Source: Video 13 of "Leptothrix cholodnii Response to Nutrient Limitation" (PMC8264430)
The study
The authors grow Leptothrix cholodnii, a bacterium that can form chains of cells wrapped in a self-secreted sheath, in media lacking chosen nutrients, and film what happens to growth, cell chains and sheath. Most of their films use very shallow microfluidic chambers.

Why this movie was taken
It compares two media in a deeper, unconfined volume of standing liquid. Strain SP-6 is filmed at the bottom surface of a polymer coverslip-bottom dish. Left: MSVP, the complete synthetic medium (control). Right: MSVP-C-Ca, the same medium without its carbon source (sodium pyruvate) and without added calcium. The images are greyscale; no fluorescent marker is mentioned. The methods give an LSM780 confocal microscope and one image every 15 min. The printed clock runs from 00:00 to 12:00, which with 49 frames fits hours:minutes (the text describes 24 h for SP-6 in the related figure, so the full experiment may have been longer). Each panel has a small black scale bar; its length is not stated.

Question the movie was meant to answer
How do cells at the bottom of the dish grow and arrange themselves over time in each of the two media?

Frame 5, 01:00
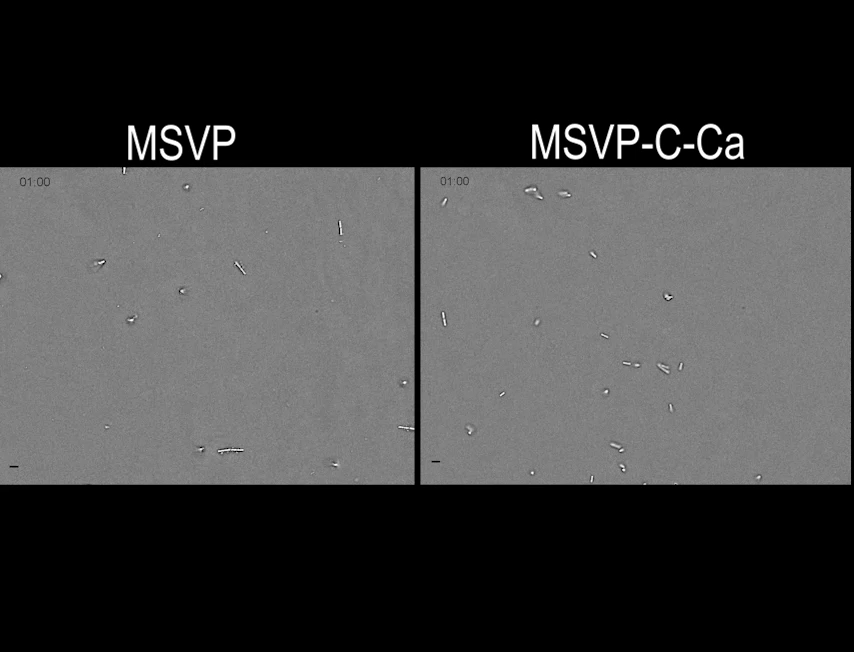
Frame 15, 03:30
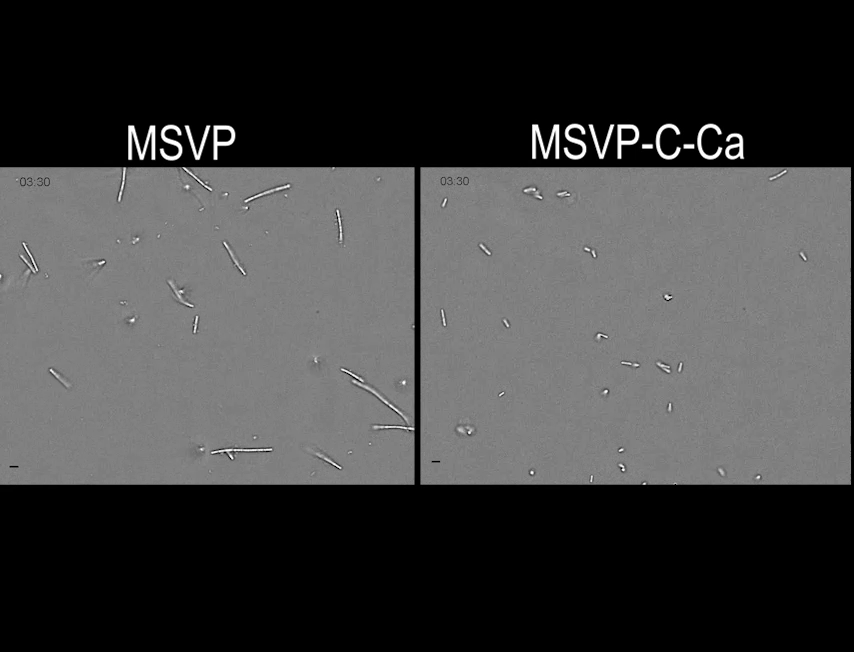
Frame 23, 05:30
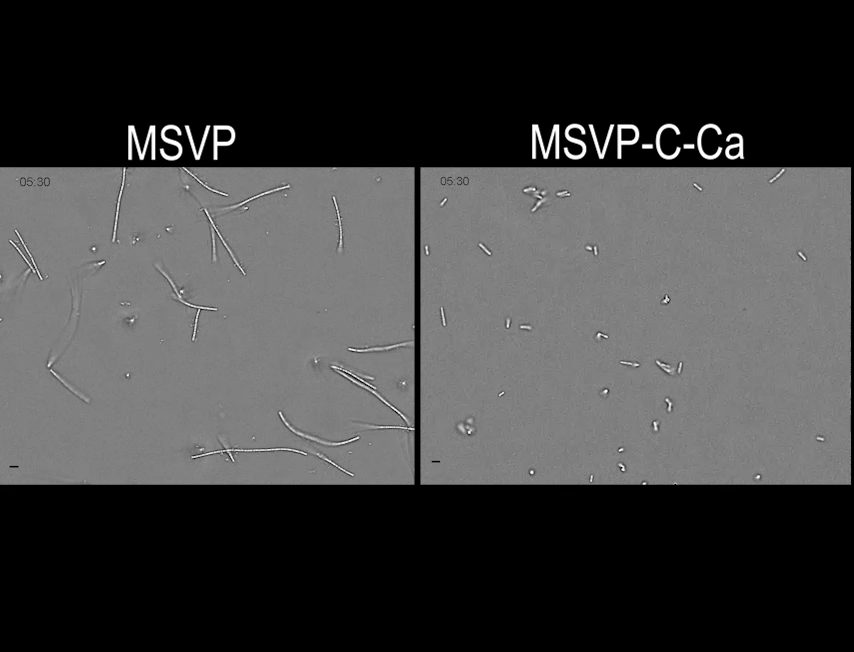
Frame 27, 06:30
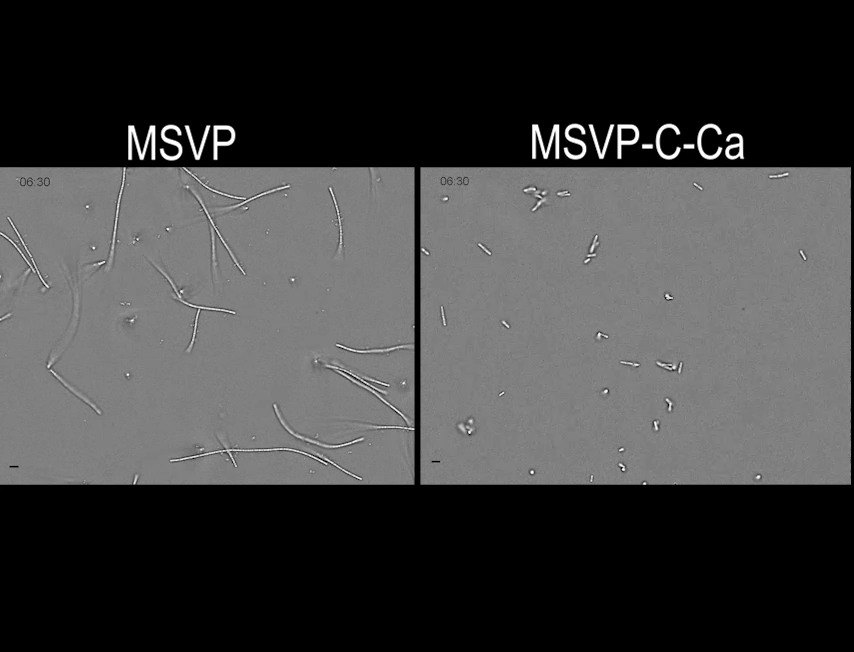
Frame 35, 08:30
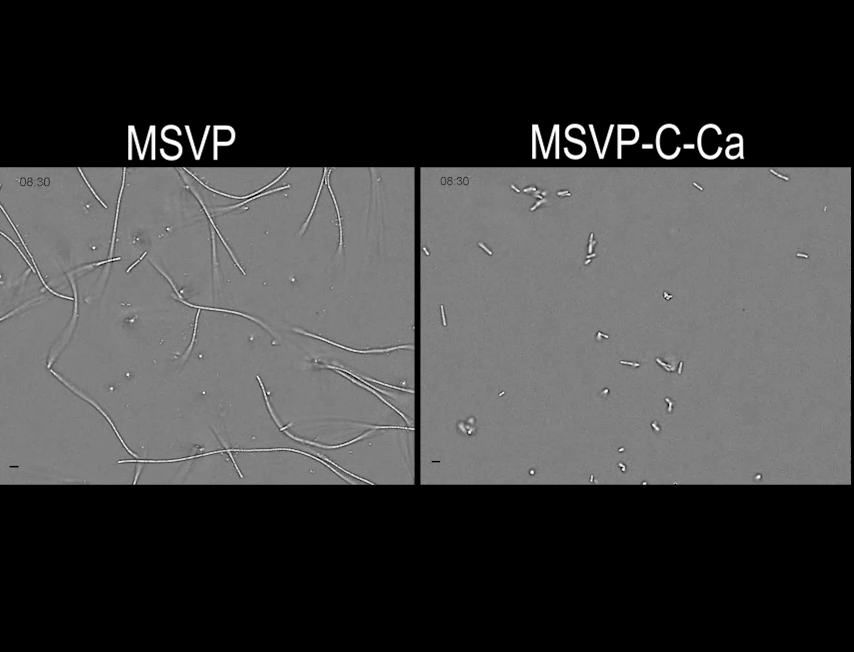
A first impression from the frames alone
Chains and starved cells repeatedly meet at ends, forming hinges, Vs and small rosette-like groups. Seen: in complete medium, a long out-of-focus chain appears by 04:00 with its base at the end of an attached chain, and that hinge stays put for 8 h while both arms lengthen. Several other chains fan out from shared spots. In depleted medium, two rods form a narrow V by 01:00, and a single body becomes a stable three-lobed group at 03:30. Inference: cell poles or chain ends may be the stickiest sites, so that they anchor to each other as well as to the floor, even without added calcium. The notes describe capture and pole tethers, but not a common end-to-end geometry shared by both media.

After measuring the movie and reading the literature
Bacteria settle beside others; sticky ends unproven
In one field of starved, low-calcium Leptothrix cells, 6 of 19 lasting arrivals came to rest touching a cell already there, more than random landing predicts, but their end-to-end look is what short rods give by geometry alone, so sticky cell ends are not shown.

The claim of sticky ends failed its key test. In the starved panel about four of five readable contacts were end to end, but randomly placed short rods meet that way 57-85% of the time, and even five of five would not have been convincing (p 0.135 at a chance of 0.67). In complete medium about two of five were end to end, also not distinguishable from chance. Labels, mutants and chelators that could test the cause are absent.

The structures themselves are mostly real, with different histories from those described. In complete medium the hinge is not one bent chain: the second arm is absent in frame 16 and present in frame 17, already longer than the first. The two tips never merge; the first was at the same place before, and a 5-6 px gap lasts to the end. Two tips anchored separately to the floor would look the same. The left V comes from three chains that appear together, and one outgrows the apex. The hub is an earlier end-on cell reached by two chains as they extend.

In medium without carbon or added calcium, the V arrives paired in frame 5 and leaves whole between frames 41 and 42, and the lobed group is compound by frame 3. The clearest joining is elsewhere: a second rod appears at the end of a lone rod at frame 13, a clump joins at frame 24, and the group swings as one.

What survives is narrower. In this single field, 6 of 19 lasting arrivals touched an existing cell, where random landing expects 1.3 (P 0.001) and larger objects landing locally expect 2.3 (P 0.016). Against this, I scored the events alone and not blind, two isolated cases are borderline, and under the strictest test one wrong call gives 0.06 and two give 0.18. Capture and longer retention cannot be separated.

None of four other movies could test captures from suspension. The paper's Figure 5 and text contrast filaments with separate attached cells and do not discuss contact geometry in the passages read. Re-aggregation of drifting fragments with regrowth is already filmed in strain OUMS1 (PMC5037351). I judge this a starved, low-calcium instance of known Leptothrix clumping. The glue, perhaps nanofibrils, and its calcium need are inferred and untested. The next step is blinded contact scoring across many fields, with a chelator and a fibril label.

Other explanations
(1) Sticky poles or chain ends, about 15%. For: about 4 of 5 end-end contacts in the depleted panel, 2 of 5 in MSVP, chains held by one end. Against: no excess over geometry, too few events to show one, staggered, T and end-side contacts also occur, and the V apex slides.
(2) Overlap at different heights with no bond, about 5% for the whole set; open for the lobed group, which is out of focus and never moves. Against: 2 of 2 groups that moved did so as units.
(3) The hinge is one bent or broken chain: rejected. The second arm is absent until frame 17 and is then already longer than the first.
(4) Sister cells kinked after division: possible for pairs that arrive as pairs (2: the depleted V, and x 654, y 424), about 30% for those; unlikely for the frame 13 L, where a rod of about 8-9 px becomes two of 7-9 px in 15 min.
(5) Uneven settling makes neighbours: partly tested. Local landing within 40 or 60 px expects only 1.6-1.7 of 19 for single rods.

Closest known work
PMC5037351 (opened), nearest: Leptothrix OUMS1 ensheathed fragments meet in liquid, aggregate and elongate again; it says fragments can attach to each other and suggests sheath polymers. Same: drifting pieces join, then grow. Differs: strain OUMS1, rich SGP medium, no carbon or calcium removal. Left as new: short SP-6 cells joining in medium without carbon or added calcium, 6 of 19 arrivals in one field.
PMC8264430 (source, opened): loose nanofibrils at chain tips; no geometry scored in what I read.
PMC4641667 (search result only, a check, not opened): Phaeobacter rosettes with polysaccharide on some poles.
PMC3368414 (search result only, a check, not opened): Thiothrix nivea, a sheathed filament with rosettes.
Other SP-6 filament and pellicle papers were not found in this collection, so absence from print is not established.

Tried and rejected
The automatic list of new objects failed in MSVP, where growth, focus changes and sliding gave 132 events, so MSVP contacts were scored by eye and no landing test was made there. The 24 depleted-panel events were inspected one by one; movements of cells already present were dropped, and missed joinings at frames 18 and 24 and an arrival at frame 20 added, leaving 19. Drift and the single-bent-chain reading were rejected; division as the source of the frame 13 L is unlikely. Tests needed but not possible here: fibril label, chelator, sheathless or fibril-deficient mutant, z-stacks, replicate fields and blind scoring. This movie's bar is unlabelled, so no micrometres are given.

